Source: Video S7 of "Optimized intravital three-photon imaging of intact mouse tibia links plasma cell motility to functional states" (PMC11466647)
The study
The authors set up three-photon microscopy with a 1650 nm laser to film cells in living, anaesthetised adult mice, deep in the marrow of the tibia through unthinned bone, and use it to study immune cell migration.

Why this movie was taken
It is part of the description of marrow B lineage cell movement. In CD19:tdRFP mice, B lineage cells (B cells and plasma cells) express tdRFP, shown in magenta. The paper tells the two apart by segmented cell volume (plasma cells above 500 µm³), not by colour. One 3D view, 400 × 400 × 30 µm. For S7, one 60 min period (every 30 s) is followed by 120 min (every 120 s), at 3 MHz. The printed clock reads 0:00:00 at first and 2:00:00 at the end, so it may restart between periods. Scale bar 50 µm.

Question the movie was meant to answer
How do individual labelled cells in the marrow behave over the imaging period, and do they change position?

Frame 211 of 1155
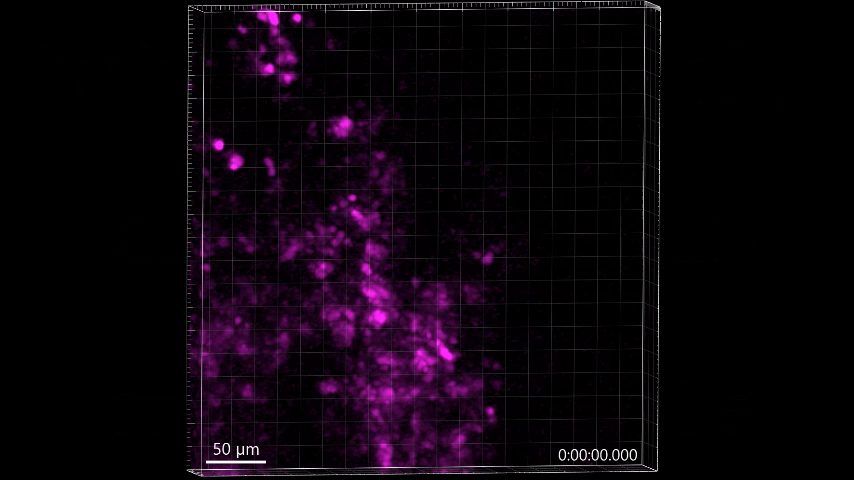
This is the living marrow of a mouse tibia, where B cells develop and where some plasma cells settle after an immune response. From other work, stromal cells making CXCL12 help hold both in supportive niches, while sinusoids give cells a route in and out. Developing and recirculating B cells can crawl through this tissue; plasma cells tend to stay near survival signals but can also move. In the reporter mouse, tdRFP marks the B lineage, and plasma cells, which lower CD19 itself, probably stay labelled because CD19-driven recombination is permanent. The recording asks which of these cells hold their place and which migrate.

At the start, B lineage cells occupy the marrow unevenly: many crowd into a dense, branching territory, a smaller group sits apart, and a few bright, rounded cells lie alone. Some bodies are elongated, which could reflect crawling, confinement or two touching cells. The large unlabelled region may be bone, a vessel or marrow lacking B lineage cells; tdRFP alone cannot say. The brightest, larger bodies could be plasma cells, but volume, not brightness, decides, and overlap within the 30 µm depth blurs cell borders in the crowded parts. One time point cannot yet reveal movement.

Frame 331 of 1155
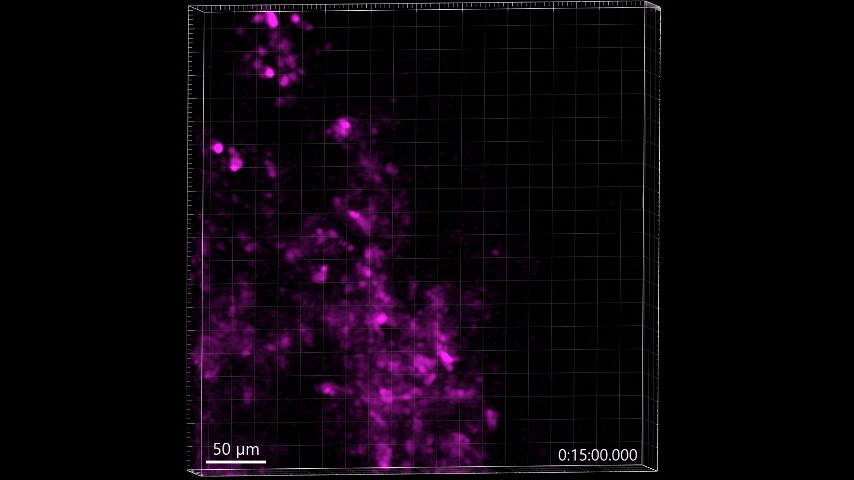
Over these 15 minutes, the labelled population appears to divide into cells that stay put and cells that rearrange. Most of the brightest B lineage cells hold their positions: the isolated pair keeps its spacing, and well-separated cells shift in the same direction by only about 1-3 µm, which is tissue or stage drift rather than crawling. The two prominent elongated bodies also keep their place and orientation, which makes confinement or two touching cells likelier than active crawling.

Around them, dimmer cells in the dense territory regroup every few minutes. A small cell near its upper part is lost from view early, and a bright part of the central column fades, while the territory keeps its outline. That fits local crawling within a lasting niche, though cells leaving the 30 µm depth or overlapping would look similar, so I cannot trace individual paths. Probably, integrin adhesion to VCAM-1 and CXCL12 sensing hold the stable cells; their staying put fits plasma cells but does not identify them.

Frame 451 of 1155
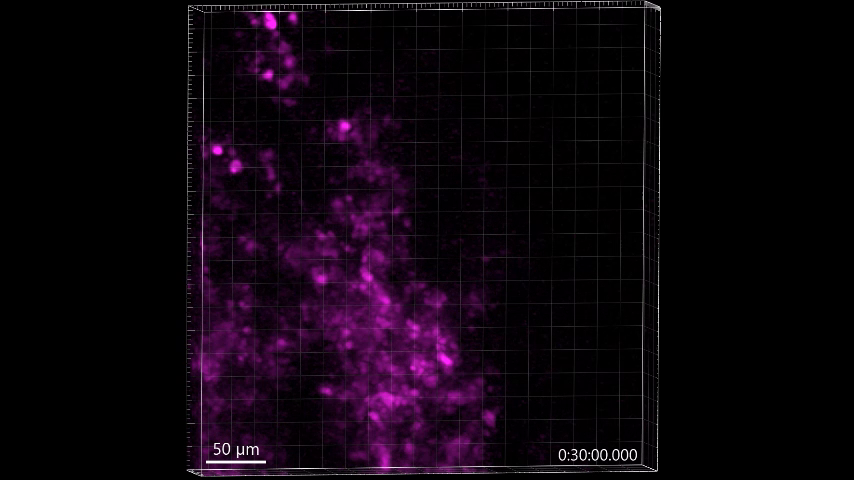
The B lineage population keeps its layout while some cells within it fade or break up. The bright isolated pair, the lone rounded cell above the dense territory and the elongated body on its outer flank all persist, with only a shared drift of about 2 µm. Half an hour in one spot is compatible with adhesive retention, although the movie shows neither the adhesion molecules nor the stromal partners.

In the central column, a bright cell stays at its spot to about 23 minutes, then fades into its surroundings by about 25. From about 18.5 minutes a smaller cell is distinct some 30 µm away, and it is still there at the end of this interval. Both are visible together for several minutes, so this is not one cell crawling between the two spots; the first probably left the imaged depth or dispersed its signal by changing shape. Part of the column also brightens at 16 minutes in a straight-edged patch, an image-processing effect that should not be read as cells arriving.

The upper elongated body, which I had read as stable, breaks up within about a minute and a half after 24 minutes, so two cells separating, a change of shape or departure now fits better than lasting confinement.

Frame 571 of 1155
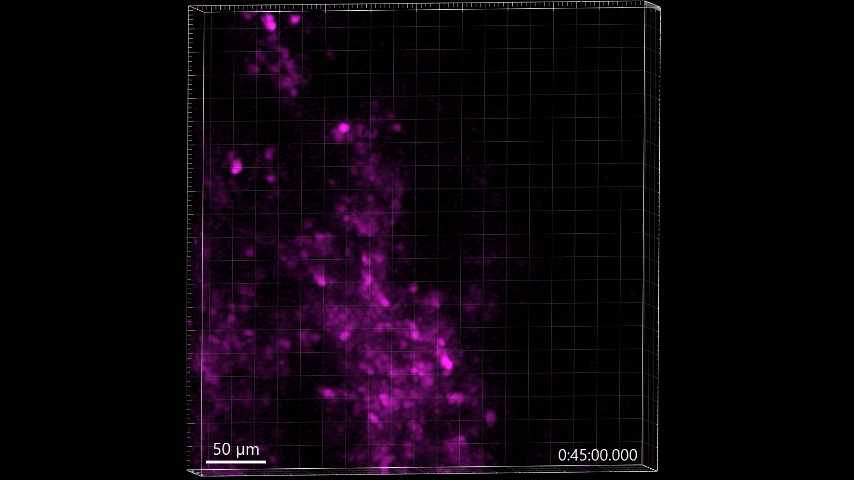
Two bright B lineage cells that had seemed settled drop out of the imaged marrow, showing that half an hour in one spot does not mean permanent retention. In the isolated pair, one cell loses almost half its brightness within a single 30 s step at 32 minutes, then fades steadily and is gone by about 38.5, while its partner about 20 µm away stays bright. A bright cell in the separate upper group dims from about 34 minutes and is lost by about 39.

The pair member fades without visibly crawling sideways, so it probably moved in depth out of the 30 µm volume; slight tissue drift in depth or cell death would look similar, though the steady partner makes a large tissue shift less likely. Entry into a sinusoid is possible, but no vessel is labelled.

The surviving partner often shows two lobes in the same arrangement and at other times looks compact, as it has since the first minutes, which fits two touching cells or one cell changing shape in place. The lone rounded cell and outer-flank elongated body hold their places, while dimmer cells keep regrouping within the same territory.

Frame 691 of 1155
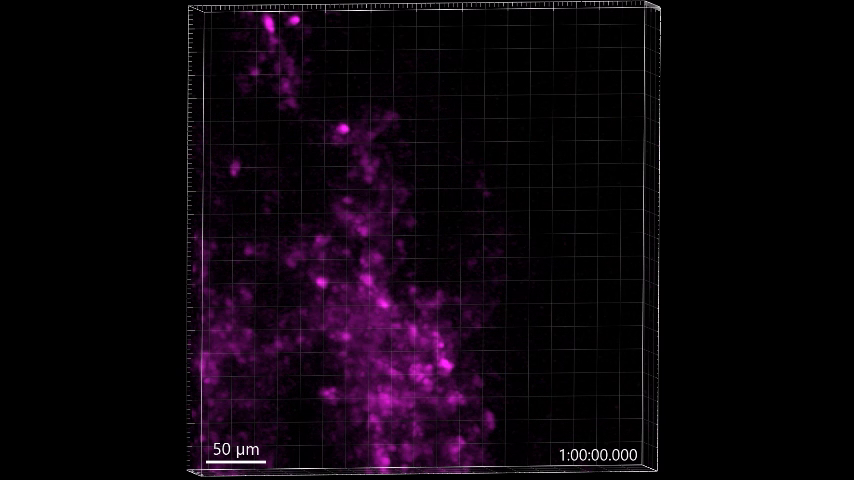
The bright B lineage cells mostly stay where they were, and the apparent dimming at the isolated site is not their doing. Between 47.5 and 48 minutes, the surviving member of the pair, the small cells beside it and the background around them all fall to about half their brightness in one 30 s step. The dimmed patch is roughly 90 µm across and has straight edges that follow no tissue boundary, so it comes from image processing or display. The survivor keeps its place inside the patch to 60 minutes without a clear recovery, and its small neighbours can no longer be judged present or gone.

In the dense territory, two cells in the central column and one on its inner flank keep their spots for the whole 15 minutes. The inner-flank cell's outline fluctuates between compact and elongated, with no lasting trend, and the outer-flank body keeps its compact lower part in place. Around them, dim cells regroup without the territory spreading into unlabelled marrow. Local retention cues probably confine this movement, but crowding prevents tracing individual paths.

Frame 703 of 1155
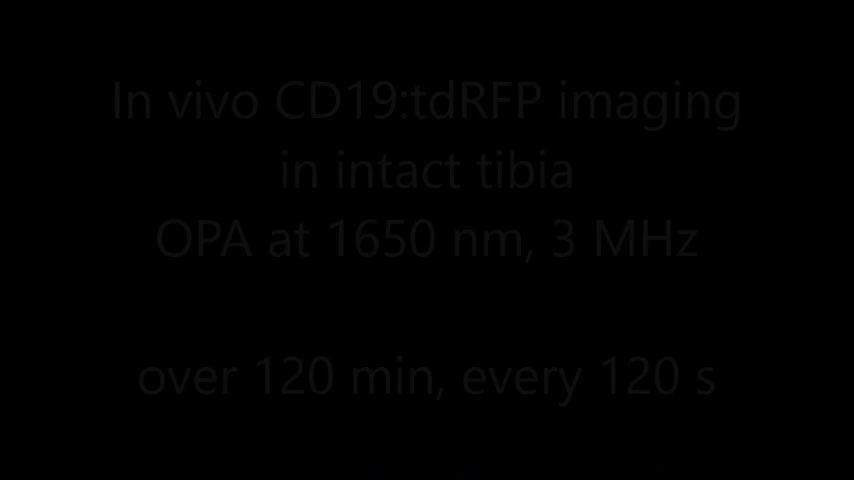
The B lineage cells are not visible here: a title card separates the 60-minute recording from a second one, so nothing can be said about their behaviour across this break. They show no change in the last view of the first period, which is held at 60 minutes. The card gives 3 MHz and 120 minutes sampled every 120 s, which supports this being Video S7.

The second period suits a different part of the biology. Two hours is a stronger test of residence, which is expected of many plasma cells in survival niches but does not identify them. The longer interval works against fast crawlers: a lymphocyte moving at 5 µm/min would travel about 10 µm between time points, roughly its own diameter, and in crowded marrow could seem to vanish and reappear. The movie does not state the gap between recordings, although the study describes the two hours as following the first, so cells should be matched across it only if the marrow layout is recognisably the same.

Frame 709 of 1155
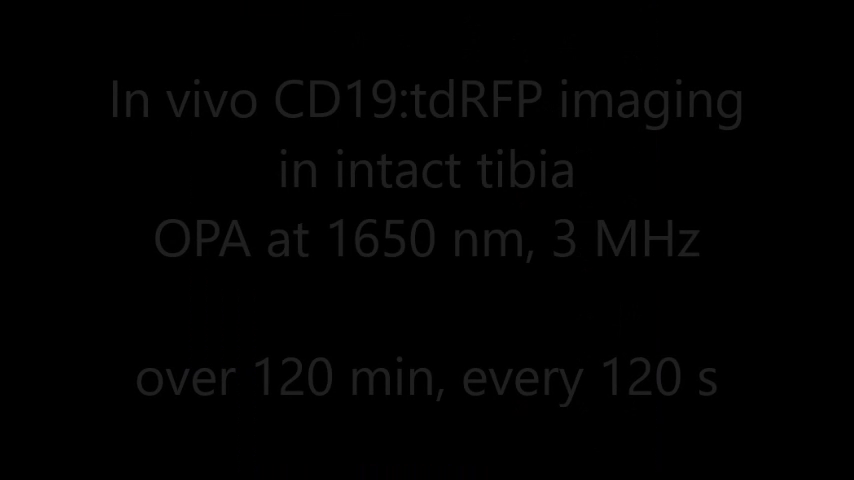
The B lineage cells are still out of view, because the same title card for the second recording only becomes more legible. This interval therefore says nothing new about whether cells stayed, crawled or left, and the lack of tdRFP signal is a break in the film, not a loss of cells from the marrow.

The questions carried over from the first hour stay open: whether the surviving member of the isolated pair, the lone rounded cell and the outer-flank elongated body are long-term residents. The coming two hours can test these only if the same marrow territory returns.

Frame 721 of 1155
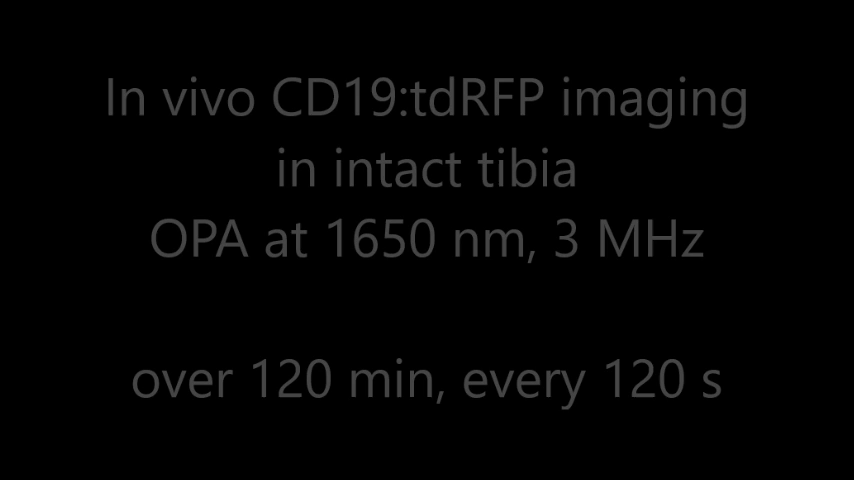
The B lineage cells remain out of view behind the same title card, so this interval adds no evidence about which cells stayed, crawled or left. The missing tdRFP signal is still a break in the film, and no marrow time can be read from it.

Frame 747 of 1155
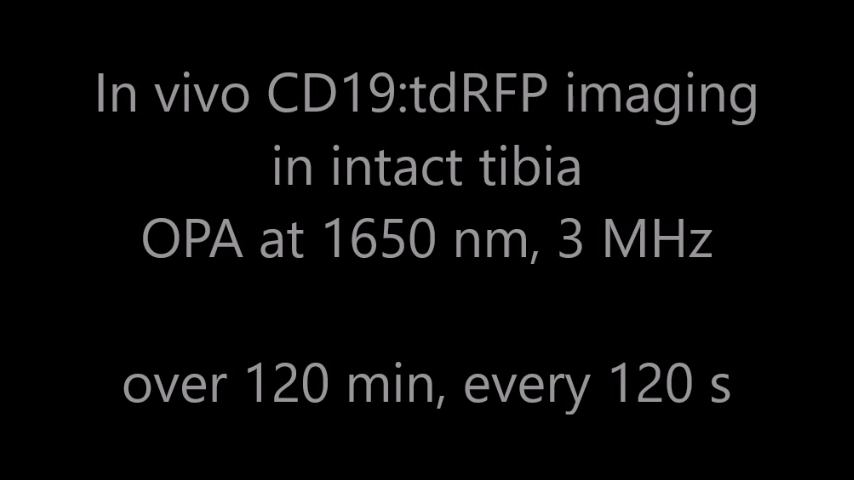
The B lineage cells are still hidden behind the title card for the two-hour recording, so this interval shows nothing about whether they stayed, crawled or left, and no marrow time passes on screen.

When the cells return, the first view should be read as a new starting point. Cells missing from their old spots could have moved during the unstated gap, or a slightly different depth of marrow could have been imaged. Only a recognisable layout, with the dense branching territory and its outlying cells in the same arrangement, would let residence be followed from the first hour into the second period.

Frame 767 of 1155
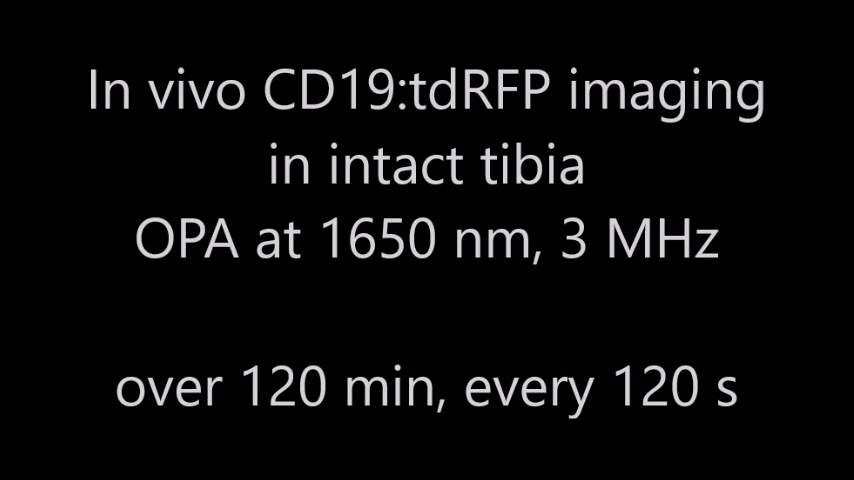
The B lineage cells are still out of view behind the same title card, so this interval says nothing about which cells stayed, crawled or left, and the absent tdRFP signal remains a break in the film rather than a change in the marrow.

The open questions from the first hour are unchanged: whether the lone rounded cell, the outer-flank elongated body and the surviving member of the isolated pair are long-term residents. The coming period, sampled every 120 s, can follow slow or settled cells well, but it will show fast crawlers only as jumps between time points.

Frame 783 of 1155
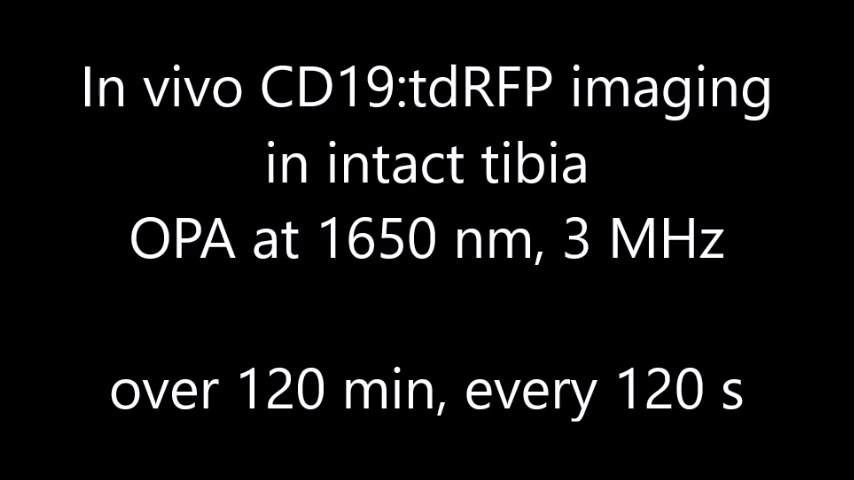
The B lineage cells remain out of view behind the title card for the two-hour recording, so this interval adds no evidence about which of them stayed, crawled or left the imaged marrow. The absent tdRFP signal is still a break in the film, and the residence seen in the first hour can be neither extended nor overturned until labelled cells return.

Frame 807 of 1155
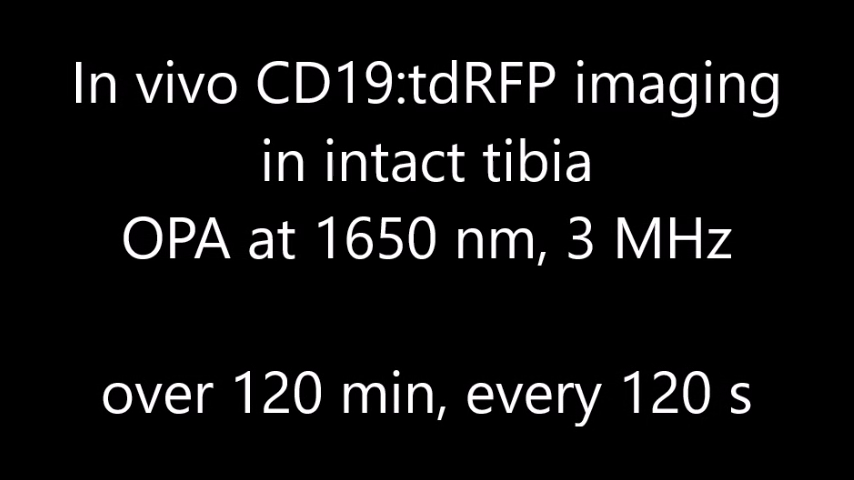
The B lineage cells are still hidden behind the title card for the two-hour recording, so this interval gives no new evidence on whether they stayed, crawled or left. No marrow time passes on screen, and the absent tdRFP signal says nothing about cell loss. What the first hour supports is unchanged: a lasting labelled territory with some cells held in place and others turning over inside it, and no way yet to tell plasma cells from B cells by behaviour alone.

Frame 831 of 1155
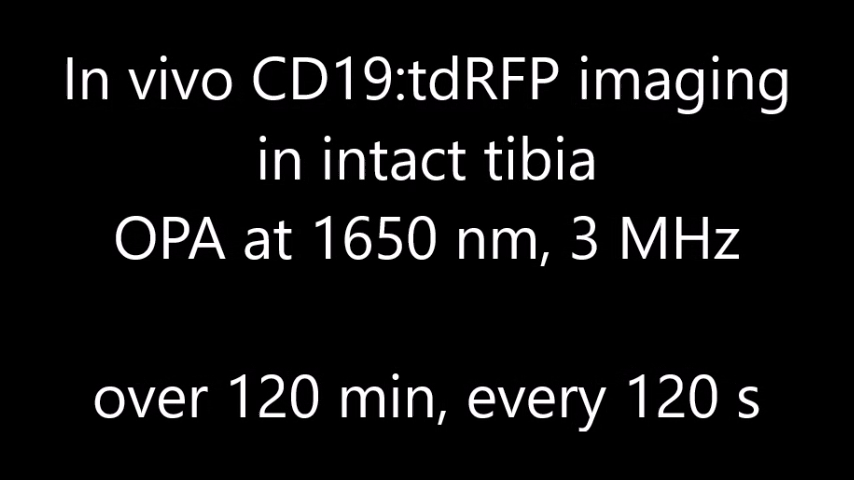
The B lineage cells remain out of view behind the title card for the two-hour recording, so this interval shows nothing about whether they stayed, crawled or left. No marrow time passes on screen, and the missing tdRFP signal is still a break in the film. The first-hour picture, of some cells held in place while others turn over within a lasting territory, therefore stands untested until the labelled marrow returns.

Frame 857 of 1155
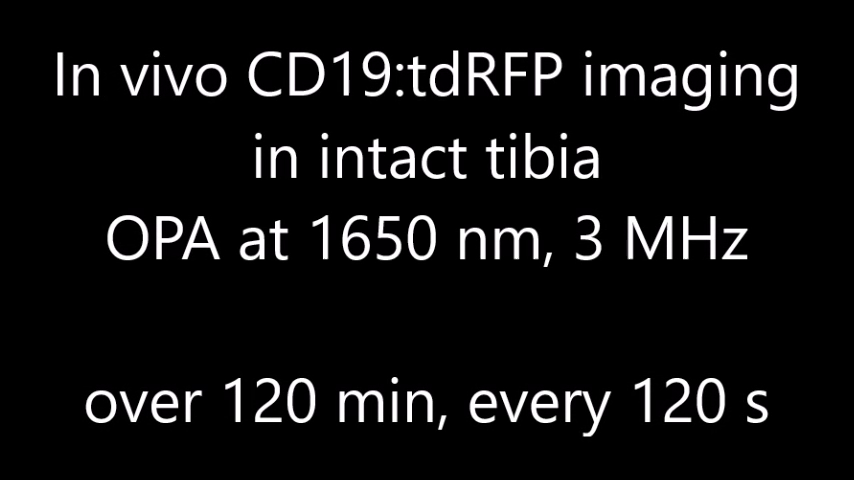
The B lineage cells are still out of view behind the title card for the two-hour recording, so this interval adds nothing about which of them stayed, crawled or left. No marrow time passes on screen, and the absent tdRFP signal remains a break in the film rather than a loss of cells. The first-hour reading is unchanged: some cells held their place while others turned over within a lasting territory, and neither behaviour separates plasma cells from B cells.

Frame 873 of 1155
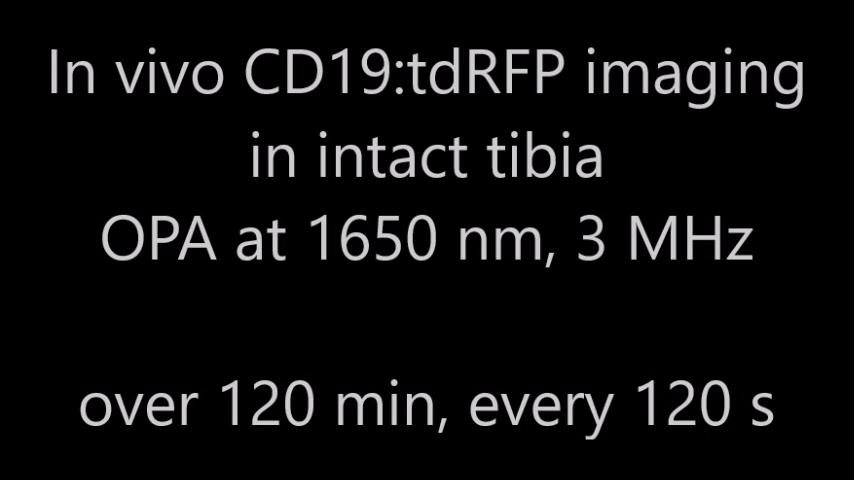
The B lineage cells are still out of view, and this interval adds nothing about which of them stayed, crawled or left: only the title card for the two-hour recording is shown, and it has begun to fade. No marrow time passes on screen, and the absent tdRFP signal is still a break in the film.

The fade suggests the second recording is about to begin. If the same marrow returns, the lone rounded cell and the outer-flank elongated body are the most useful cells to look for, because both held their place through the first hour. Finding them again would extend their residence, while their absence could mean departure during the unstated gap or a slightly different imaging depth.

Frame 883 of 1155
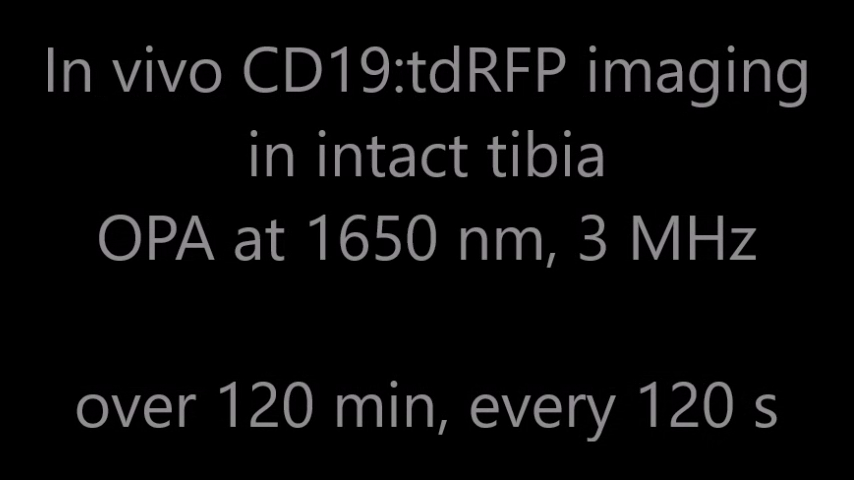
The B lineage cells are still out of view while the title card for the two-hour recording fades further, so this interval adds nothing about which of them stayed, crawled or left. No marrow time passes on screen, and the absent tdRFP signal remains a break in the film. The first-hour reading therefore stands unchanged: some cells held their place while others turned over within a lasting territory, and whether the longest-staying cells remain resident beyond that hour is still untested.

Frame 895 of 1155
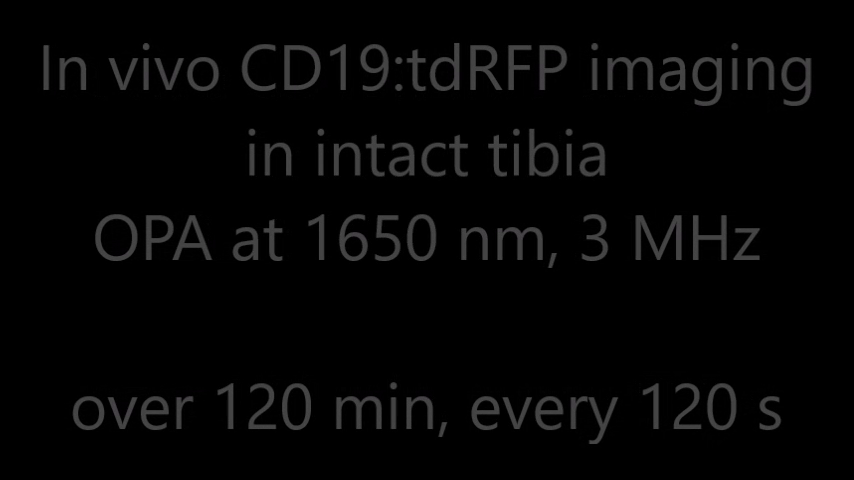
The B lineage cells are still out of view as the title card for the two-hour recording fades almost to black, so this interval adds nothing about which of them stayed, crawled or left. No marrow time passes on screen, and the absent tdRFP signal remains a break in the film rather than a loss of cells. The first-hour reading is unchanged: some cells held their place while others turned over within a lasting territory, and longer residence is still untested.

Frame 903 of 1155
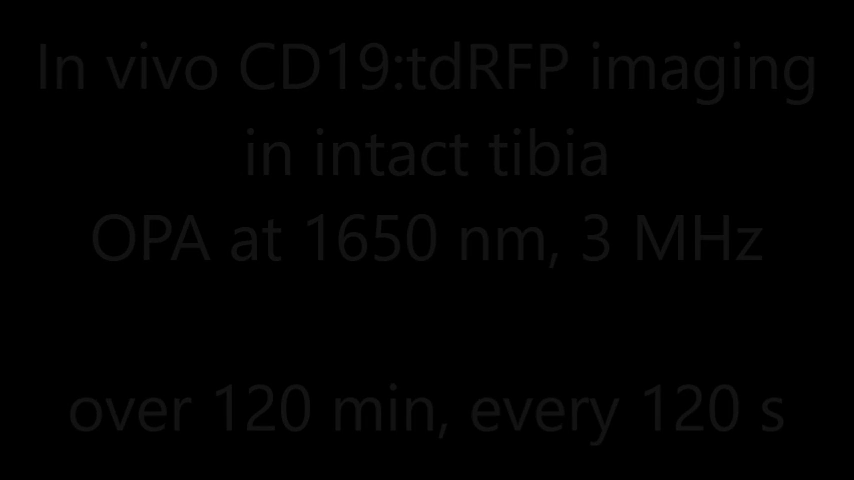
The B lineage cells are still out of view while the last of the title card for the two-hour recording fades out, so this interval adds nothing about which of them stayed, crawled or left. No marrow time passes on screen, and the absent tdRFP signal is still a break in the film rather than a loss of cells. The first-hour reading stands: some cells held their place while others turned over within a lasting territory, and residence beyond that hour remains untested.

